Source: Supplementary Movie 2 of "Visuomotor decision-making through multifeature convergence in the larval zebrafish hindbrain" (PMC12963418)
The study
The authors combine behaviour, modelling, two-photon calcium imaging and anatomy to ask how larval zebrafish handle moving dots and left-right brightness differences shown together.

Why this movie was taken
It gives examples of the functional imaging. Larvae (5 days old, agarose-embedded) carry elavl3:H2B-GCaMP8s, a calcium sensor in the nuclei of almost all neurons (grey, brighter when calcium rises). Three planes from three different fish, averaged over trials: forebrain (top left), midbrain (bottom left), hindbrain (bottom right). Top right: illustration of the red stimulus projected from below. Order: motion, luminance (one side brighter), congruent (motion towards the brighter side), conflicting (motion towards the darker side). Each has 10 s baseline with flickering, non-coherent dots, 30 s stimulus and 20 s post-stimulus baseline. Planes were scanned at about 1 Hz; neural data play at 5x, while the stimulus illustration is stated to run at original speed. Scale bar 50 µm.

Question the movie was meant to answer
Do neurons in these three planes change activity with each stimulus, and if so where, when and for how long?

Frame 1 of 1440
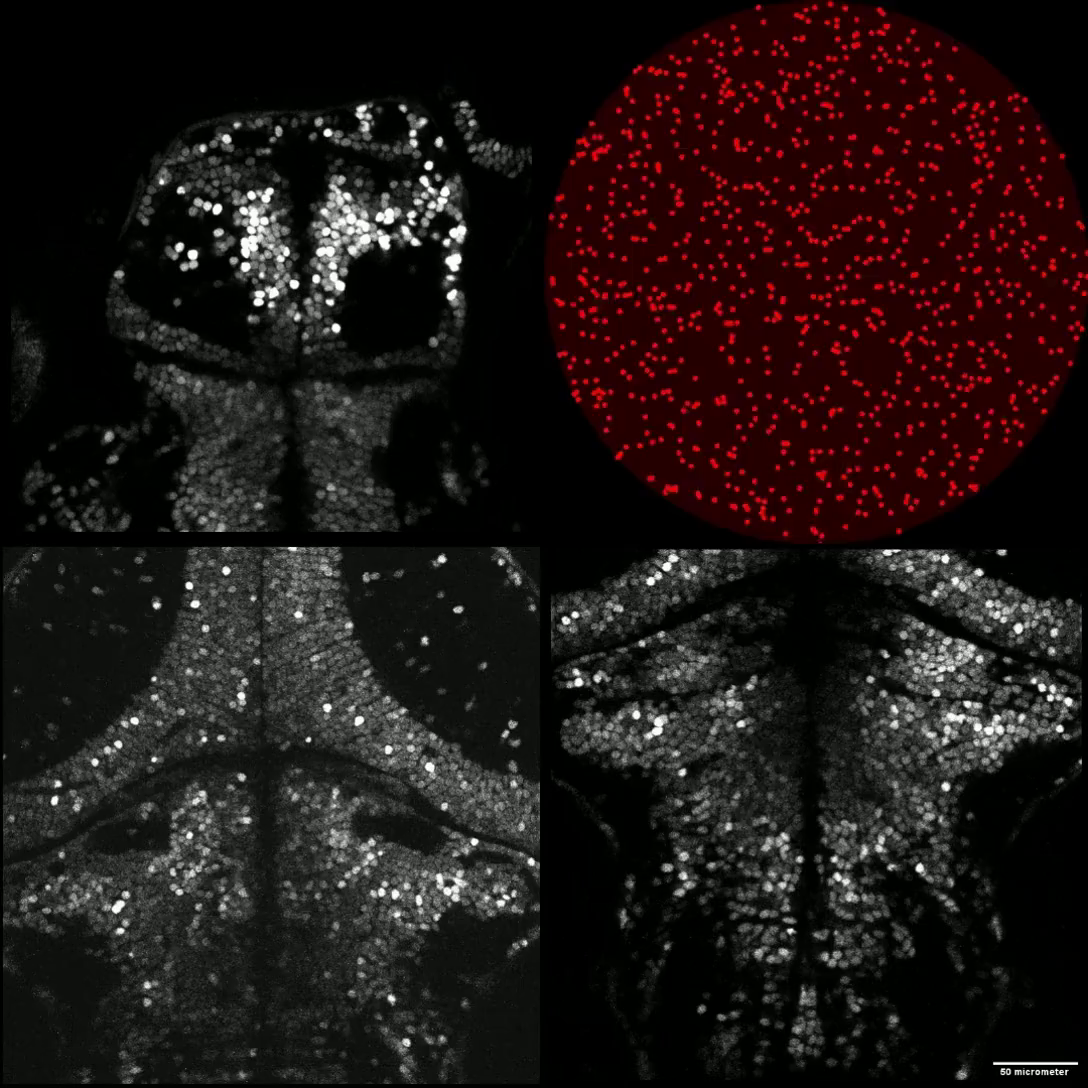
Three larval brains are at baseline, before any directional cue, each neuron reporting its own calcium through nuclear GCaMP8s. Rostrally, telencephalic neurons crowd either side of the midline around dark, nucleus-poor neuropil, with probable diencephalon behind. In the midbrain plane, densely packed periventricular cells flank the midline and fan out around tectal neuropil containing only scattered nuclei; anterior hindbrain lies caudally. The hindbrain plane runs from the tectal edge through probable cerebellum into rows of medullary neurons.

In other larval zebrafish work, retinal signals reach the pretectum and tectum, direction-selective pretectal cells combine input from both eyes, and anterior hindbrain circuits accumulate motion evidence to bias left or right turns. Larvae tend to turn with whole-field motion and towards light, so the experiment asks how the brain handles these cues when they agree or compete.

The stimulus disc is evenly lit on both sides and filled with dots, consistent with the non-coherent baseline, though one frame cannot show motion. Bright nuclei are present on both sides of all three brains, especially in the telencephalon, but this may reflect sensor expression as much as ongoing activity. Only changes from here can reveal responses; nuclear calcium will lag and smooth spiking, and trial averaging hides single-trial variability.

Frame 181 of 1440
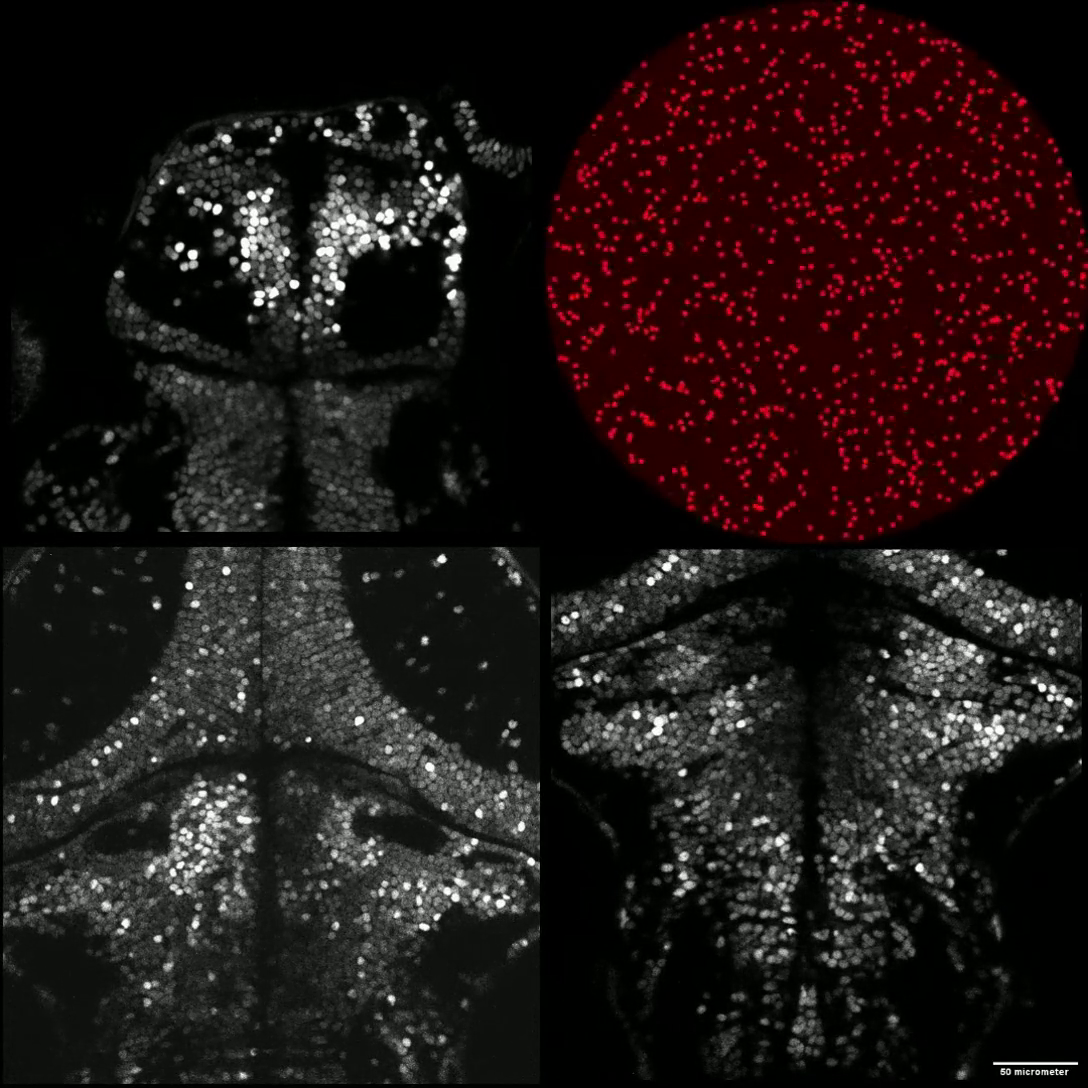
Coherent motion is now driving a strongly one-sided response in the anterior hindbrain. By the stated timing, motion began about 20 s ago. In the midbrain plane, a compact group of nuclei beside the midline, just behind the tectum, is near baseline at onset, reaches half its rise in about 5 s, peaks by roughly 15 s at nearly half above baseline, and remains high. Its mirror-image group does not join in, and medial nuclei there dim. The dots drift steadily sideways, toward the active group's side if brain and stimulus share orientation.

This slow, sustained build-up fits the motion-evidence integration attributed to the anterior hindbrain in other work (PMC12991127), and the dimming opposite would fit reciprocal inhibition. Neither is proven: slow nuclear calcium could stretch a faster response, and eye or tail movements could contribute.

In the hindbrain-plane fish, rostral medullary nuclei on the same side rise slightly within 5 s. A broader, bilateral rise in medullary, lateral and cerebellar-region nuclei starts only about 12 s into motion, peaks about 3 s later and is already subsiding, so it is poorly locked to onset and may be motor-related. Tectal cells change only sparsely and the forebrain barely at all, so the bright telencephalic nuclei are not motion responses; their brightness more likely reflects expression or ongoing activity.

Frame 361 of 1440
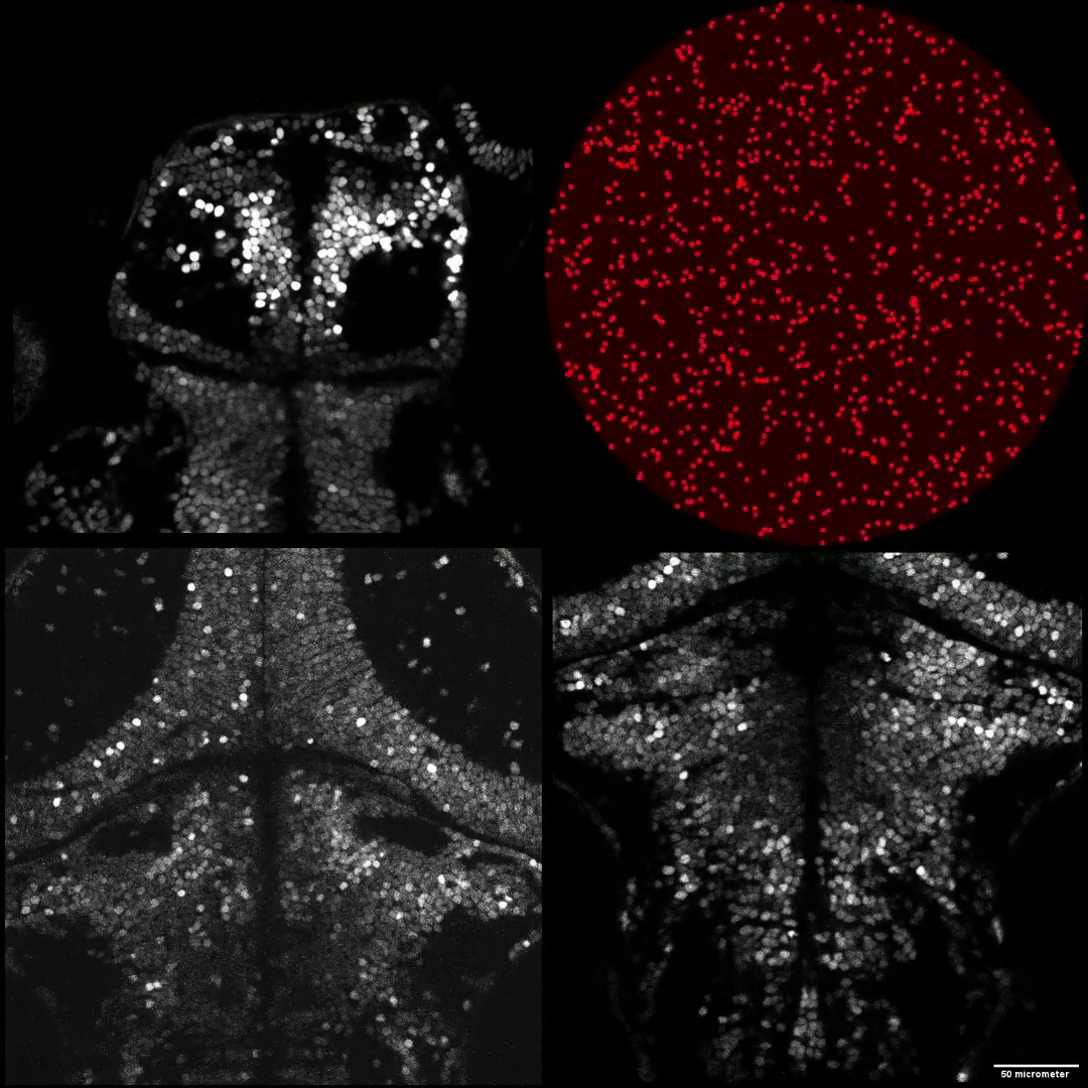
The anterior hindbrain loses its one-sided activity once coherent motion stops, and the balance briefly tips the other way. By the stated timing, the motion-active medial group stays bright to stimulus end, is half-way down after about 6 s and is back near baseline by 15 s. Meanwhile a small cluster beside the opposite neuropil brightens well above its pre-motion level, peaks at about 10 to 13 s, then fades.

Most nuclei suppressed during motion only recover to baseline; the overshoot comes from a minority, many of which were little suppressed. Simple rebound from mutual inhibition therefore explains the recovery better than the overshoot. A motion after-effect, as reported in larval zebrafish pretectum (PMC8334359), could drive these cells. So could a gaze or turning shift, since rostral hindbrain neurons tuned to gaze alternate between sides in other recordings (PMC5608914). Decay over seconds could reflect persistent circuit activity, slow nuclear calcium clearance, or both.

Cerebellar-region and medullary nuclei show no comparable switch of sides, and the telencephalon stays essentially unchanged. Tectal nuclei on one side of the hindbrain plane brighten about 5 s before motion stops and again soon afterwards, and diencephalic nuclei rise on both sides roughly 7 to 10 s after offset; the first has no cue to explain it, so spontaneous or movement-linked activity is likely. All three planes change abruptly at the current frame, the start of the luminance block, so this is a separate trial average and the remaining asymmetry need not be a direct continuation.

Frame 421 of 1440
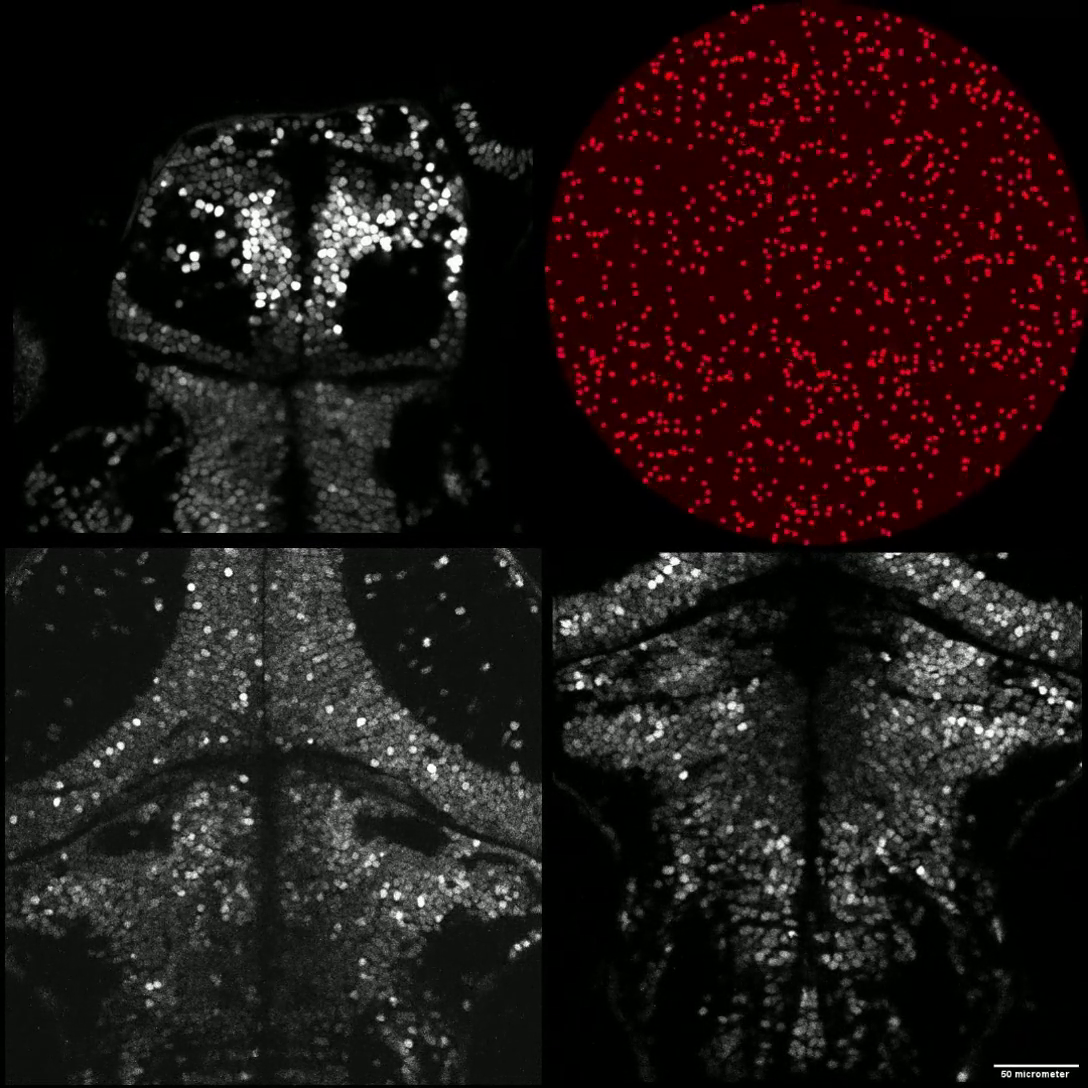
The anterior hindbrain settles towards left-right balance before the luminance cue arrives. By the stated timing, these are the 10 s of baseline in the luminance block, and the evenly lit disc gives the fish no brighter side yet. In the midbrain plane, the nuclei beside the hindbrain neuropil that start brighter dim modestly over the first 5 s while their partners brighten a little, so the two neuropil-bordering clusters are almost equal at the cue. Lateral hindbrain nuclei on both sides brighten slightly over the same seconds, then level off. These changes are small, unlike the strong one-sided build-up during motion.

The dimming probably reflects activity, or slowly clearing nuclear calcium, left over from whatever stimulus preceded these trials. Spontaneous alternation between the two sides is less likely to survive averaging, unless it is locked to the trial sequence.

Telencephalic, cerebellar-region and medullary nuclei show no clear sustained change, and tectal nuclei only drift upward weakly in the last seconds. Flickering, non-coherent dots alone therefore evoke no obvious directional state here, giving a near-balanced reference for the coming brightness difference.

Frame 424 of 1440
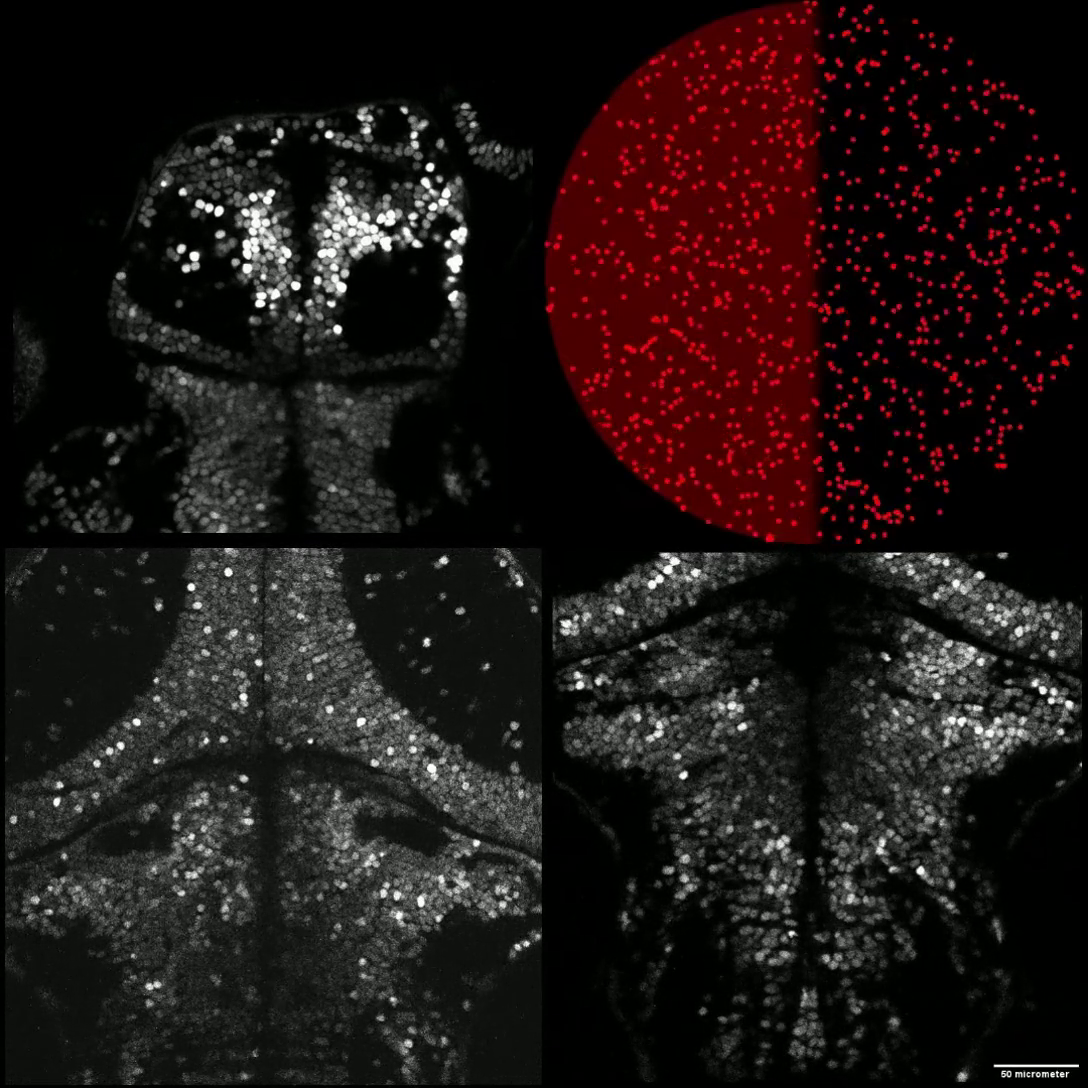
The luminance cue has just arrived, but none of the three brains visibly responds yet. One half of the arena is now brighter than baseline and the other darker, with dots still on both sides. One eye should therefore see mainly brightening and the other dimming, probably engaging retinal ON and OFF pathways together. In larval zebrafish, retinal axons cross almost completely, so each eye's signal first reaches the opposite side of the brain.

Telencephalic, tectal, anterior hindbrain, cerebellar-region and medullary nuclei all look unchanged. This does not show that they ignore light: at 5x playback, these three frames cover only about half a second, less than one scan, and nuclear calcium lags spiking. The near-balanced anterior hindbrain is thus the starting point for judging whether brightness evokes a brief response to the change or a lasting left-right bias.

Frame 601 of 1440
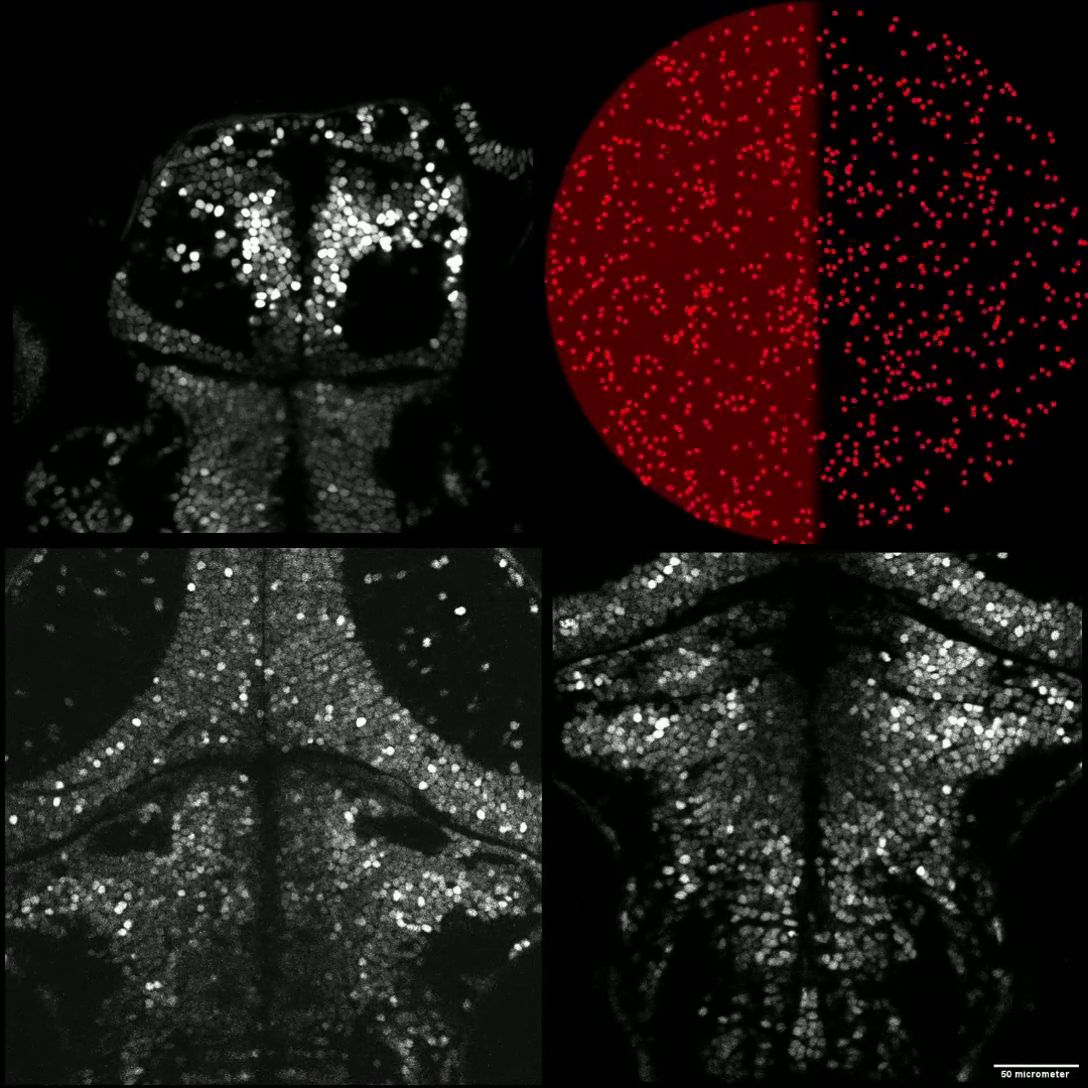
The luminance cue evokes a strong crossed tectal response and a broad early hindbrain rise, without the one-sided medial build-up seen with motion. In the midbrain plane, periventricular nuclei in the caudal tectum opposite the brighter field, if brain and stimulus share orientation, brighten within about 2 s and peak at 5 to 6 s, roughly 40% above baseline. They then fall to about half that rise and hold it to stimulus end, with about a quarter of the nuclei still clearly raised. The other tectum shows a smaller, briefer rise. This fits crossed retinal ON input, with a transient and a sustained part. Nuclei beside the hindbrain neuropil also brighten briefly on both sides, longer on the tectum-active side, as cells sensitive to light change might.

In the hindbrain plane the tectum responds first, strongest on the same side. Cerebellar-region, medullary and lateral rostral nuclei follow on both sides, peaking at about 6 s and mostly decaying over the next 10 to 15 s. That spread suggests an initial bout of swimming as much as a visual response. Lateral rostral nuclei fall more slowly, then rise again about 27 s after onset.

In the midbrain plane, lateral hindbrain nuclei dim slightly for the first 20 s and brighten on both sides only from about 22 s, so their raised state at stimulus end is not lasting luminance drive and is probably spontaneous or movement-linked. Telencephalic nuclei show no clear sustained response.

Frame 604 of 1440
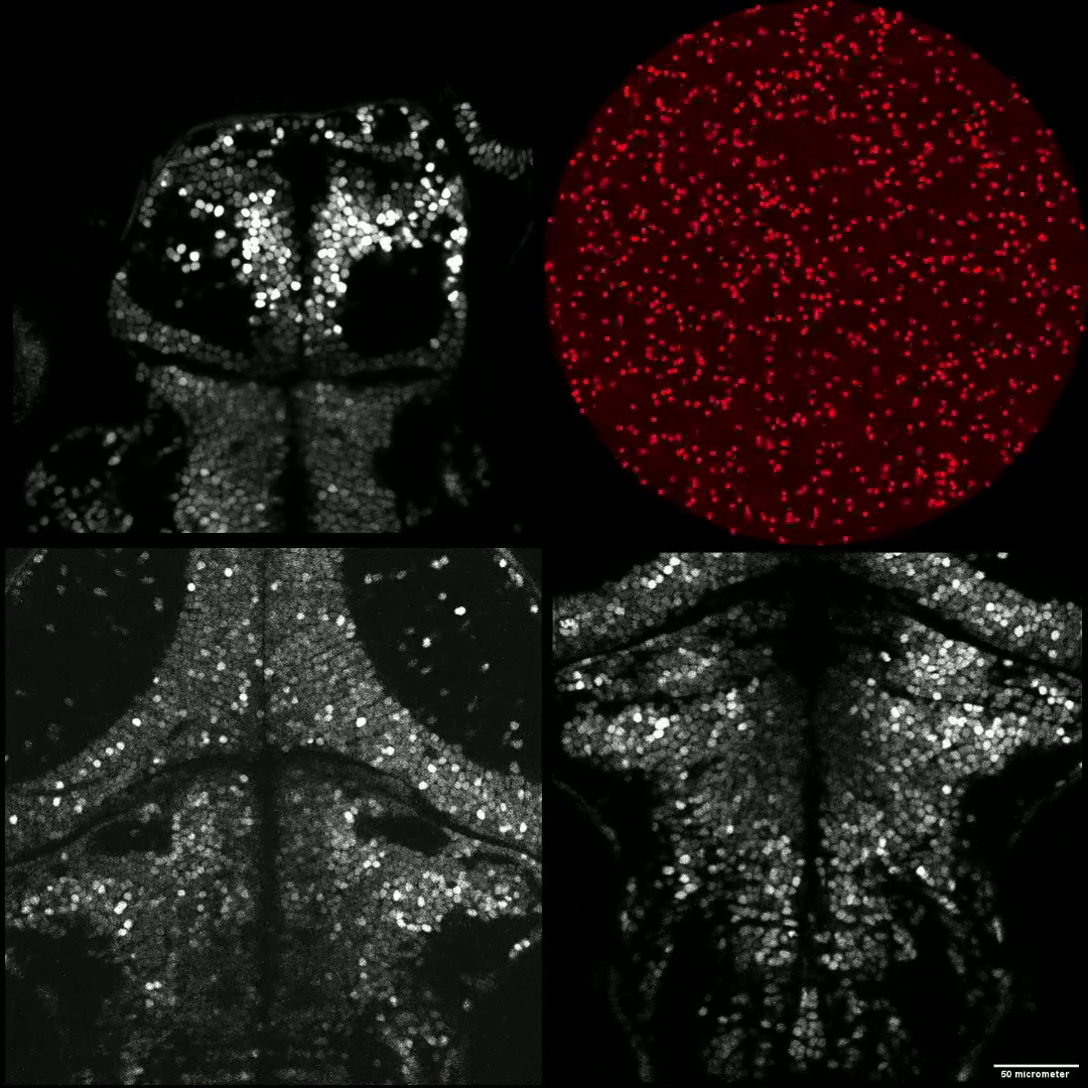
The brightness difference has just ended, but the larval brains still carry the activity present at its end. The arena is evenly lit again, so the field that was bright has dimmed and the field that was dark has brightened. The eyes should therefore swap roles, with mainly OFF signals from the eye that faced the bright side and ON signals from the other.

No response to this swap is visible yet. The partly sustained tectal response, the late-rising lateral hindbrain nuclei in the midbrain plane, and lateral rostral nuclei in the hindbrain plane all stay as bright as at stimulus end, while medullary and telencephalic nuclei also look unchanged. Only about half a second has passed, less than one scan, so this persistence cannot distinguish continued firing from slow nuclear calcium clearance. If the tectal response depends only on ON input, the opposite side should brighten next; a rise on both sides would mean that dimming excites tectal cells too. The lateral hindbrain cells rose too late to be read simply as brightness trackers, so their decline would not settle what drives them.

